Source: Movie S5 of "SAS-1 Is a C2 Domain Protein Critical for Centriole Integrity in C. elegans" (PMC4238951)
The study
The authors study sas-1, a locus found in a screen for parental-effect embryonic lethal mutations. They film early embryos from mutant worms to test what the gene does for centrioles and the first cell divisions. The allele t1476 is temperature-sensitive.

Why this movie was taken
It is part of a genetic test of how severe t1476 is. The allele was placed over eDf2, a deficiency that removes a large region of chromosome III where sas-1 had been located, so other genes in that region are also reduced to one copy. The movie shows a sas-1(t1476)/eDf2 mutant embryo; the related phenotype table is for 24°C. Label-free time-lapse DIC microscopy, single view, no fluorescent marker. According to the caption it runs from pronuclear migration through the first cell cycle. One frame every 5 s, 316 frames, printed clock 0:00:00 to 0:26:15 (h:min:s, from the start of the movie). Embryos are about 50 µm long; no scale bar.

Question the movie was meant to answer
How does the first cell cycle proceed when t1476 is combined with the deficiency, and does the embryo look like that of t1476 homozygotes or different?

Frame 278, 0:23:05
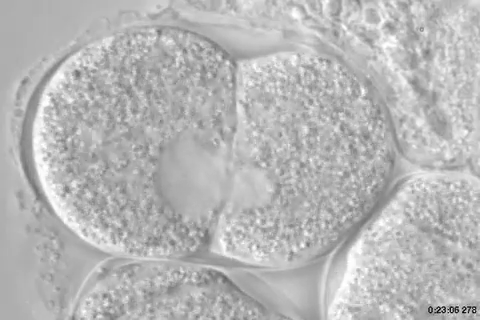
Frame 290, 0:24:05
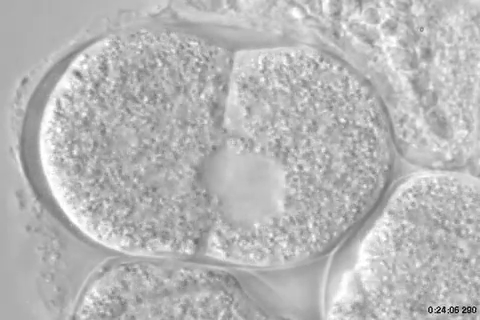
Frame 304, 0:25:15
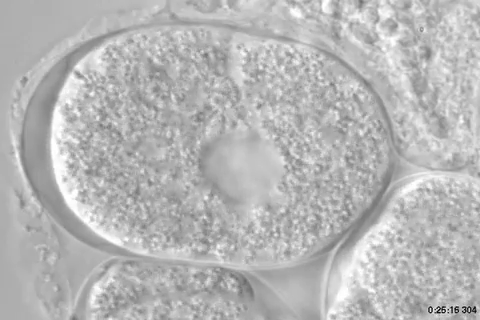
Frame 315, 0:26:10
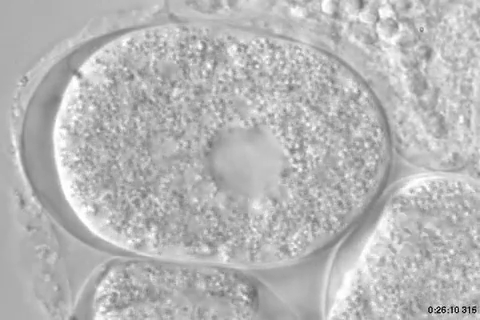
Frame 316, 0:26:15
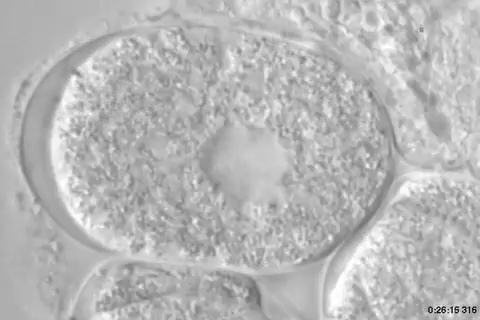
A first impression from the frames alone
An hourglass-shaped interphase nucleus passes through the incomplete furrow from the larger to the smaller compartment in under a minute. Frames: two smooth lobes face each other across the boundary at 271-280. By 289-290 they form one rounded body lying mostly on the smaller side, while boundary membrane persists above and below it. Inference from lobe sizes in the notes: lobes of about 10 x 12 and 6 µm hold roughly the volume of one sphere about 11 µm across, which is close to the final nucleus. That favours one pinched nucleus, or fusion without loss, over one nucleus shrinking while another grows independently. The transfer precedes visible retraction of the boundary, so the nucleus may be wedging the gap open rather than only following regression. Its direction, from larger to smaller compartment, is unexplained: pressure, residual microtubule pulling, or elastic recoil of a squeezed nucleus are all possible.

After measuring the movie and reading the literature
Nucleus slips through a failing cell boundary
In one mutant worm embryo, a large nucleus pressed against a failing boundary between the two halves slides into the smaller half in about 30 seconds; the force is untested, but the direction matches the flow known to run from the larger to the smaller cell when the two become connected.

What is not tested comes first: this is 1 event in 1 embryo, in one focal plane, without markers, so the force and the number of nuclei are inferred.

In this t1476/eDf2 embryo a late, oblique furrow closes on a clear area from about frame 186. A boundary then stands for minutes between a larger compartment with a large growing nucleus and a smaller one with a small clear lobe opposite it. The nucleus is still until about frame 282, after which its trailing edge moves 5.8 µm by 289, most of it in four frames at 0.22-0.27 µm/s. The leading edge overshoots and comes back as the body shortens from 14.9 to 10.5 µm. Frame differences exclude a splice or focus jump, and boundary remains above and below during passage. The observation is confirmed.

The interpretation holds in part. The transfer does start about four frames before the boundary tips clearly retreat. Whether the boundary between the lobes had opened well before is unsettled: its edge contrast falls to the open level by 270, yet a faint line is seen in averaged stills to 263-269 or later and in the kymograph to about 280. The volume argument for one pinched nucleus does not decide: the final body is 10-19% below the two lobes together and close to the left lobe alone.

The direction has a precedent. When the two cells of a normal embryo are fused by laser, cytoplasm flows from larger to smaller at 0.6 µm/s across a flat contact (PMC3254656). Here granules behind the nucleus follow it and the larger compartment's borders converge. But granules ahead show no net motion, the tracking is noisy, and the left cortex shows no step at the transfer. I therefore hold pressure-driven flow with boundary regression at about 50%, recoil at 20%, microtubule pulling at 15%.

None of five other movies (S1, S3, S4, S7, S8) shows a crossing in sampled frames, but none sampled has a nucleus in an open gap, so they are not a fair repeat. In S8 a nucleus lies beside the boundary and stays on its side; in S3 the furrow regresses with nuclei already on one side.

The paper uses this movie for monopolar spindle assembly and notes an osmolarity defect, which may explain the failing boundary (inference). What is left as new is one vivid case of a nucleus crossing a failing boundary, likely ordinary mechanics.

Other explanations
1. Elastic recoil of one pinched nucleus (about 20% as main driver, likely contributor). For: body shortens from 14.9 to 10.5 µm as it clears. Against: surface tension alone should drain the small lobe into the large one, the opposite direction (inference).
2. Microtubule pulling from the smaller side (about 15%). For: the leading end advances from about 278 and is drawn out to x = 292 at 285; a monopolar embryo may keep one organising centre, whose position I could not determine. Against: no direct sign of an aster on that side in the frames viewed; DIC cannot exclude one.
3. Boundary membrane pulling or sweeping the nucleus as it collapses, or another cause (about 15% together). Boundary shift is about 1.8 µm leftward, opposite to the 5.8 µm nuclear displacement in the fixed image frame, so the nucleus did move.
4. Nuclear number, independent of driver: two separate nuclei, the larger crossing and fusing with or passing the smaller, about 40-50%. For: line between lobes to at least 263-269; right tip fades at 284-286; final size near the left lobe. Against: no second nucleus afterwards in this plane.
5. Splice, duplicated frames or focus jump: under 2%.

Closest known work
PMC3254656 (opened, passages), nearest: laser fusion of AB and P1 gives cytoplasmic flow AB to P1, 0.6 µm/s (flat contact, n = 10) or 2.4 µm/s (curved, n = 10). Same: species, stage, DIC, larger-to-smaller direction. Differs: wild type, artificial opening, granules rather than a nucleus. What is left as new: a nucleus moving across a spontaneously failing boundary, one event.
PMC4238951 (source, opened): same movie, monopolar spindle and osmolarity defect only.
PMC12426773 (abstract only): atx-2(b261), eggshell defects and cytokinesis failure; abstract does not mention transfer.
PMC9799973 (abstract only): centralspindlin-deficient furrows, background.
Checks found no report of the transfer; titles and abstracts of open papers only.

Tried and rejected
Volume conservation as proof of one nucleus: does not discriminate. Granule tracking as a test of bulk flow: partly against flow and too noisy for a verdict. Boundary gap timing: automated gap and the visible faint line disagree for 264-280. Gap values after 291 and trailing-edge values after 290 jump erratically and were not used. Image artefact rejected. Corrected from my first draft: movie labels, strength of the early-opening claim, the probability of flow, and the statement that the genotype lacks centriole function (a monopolar embryo may keep one organising centre).

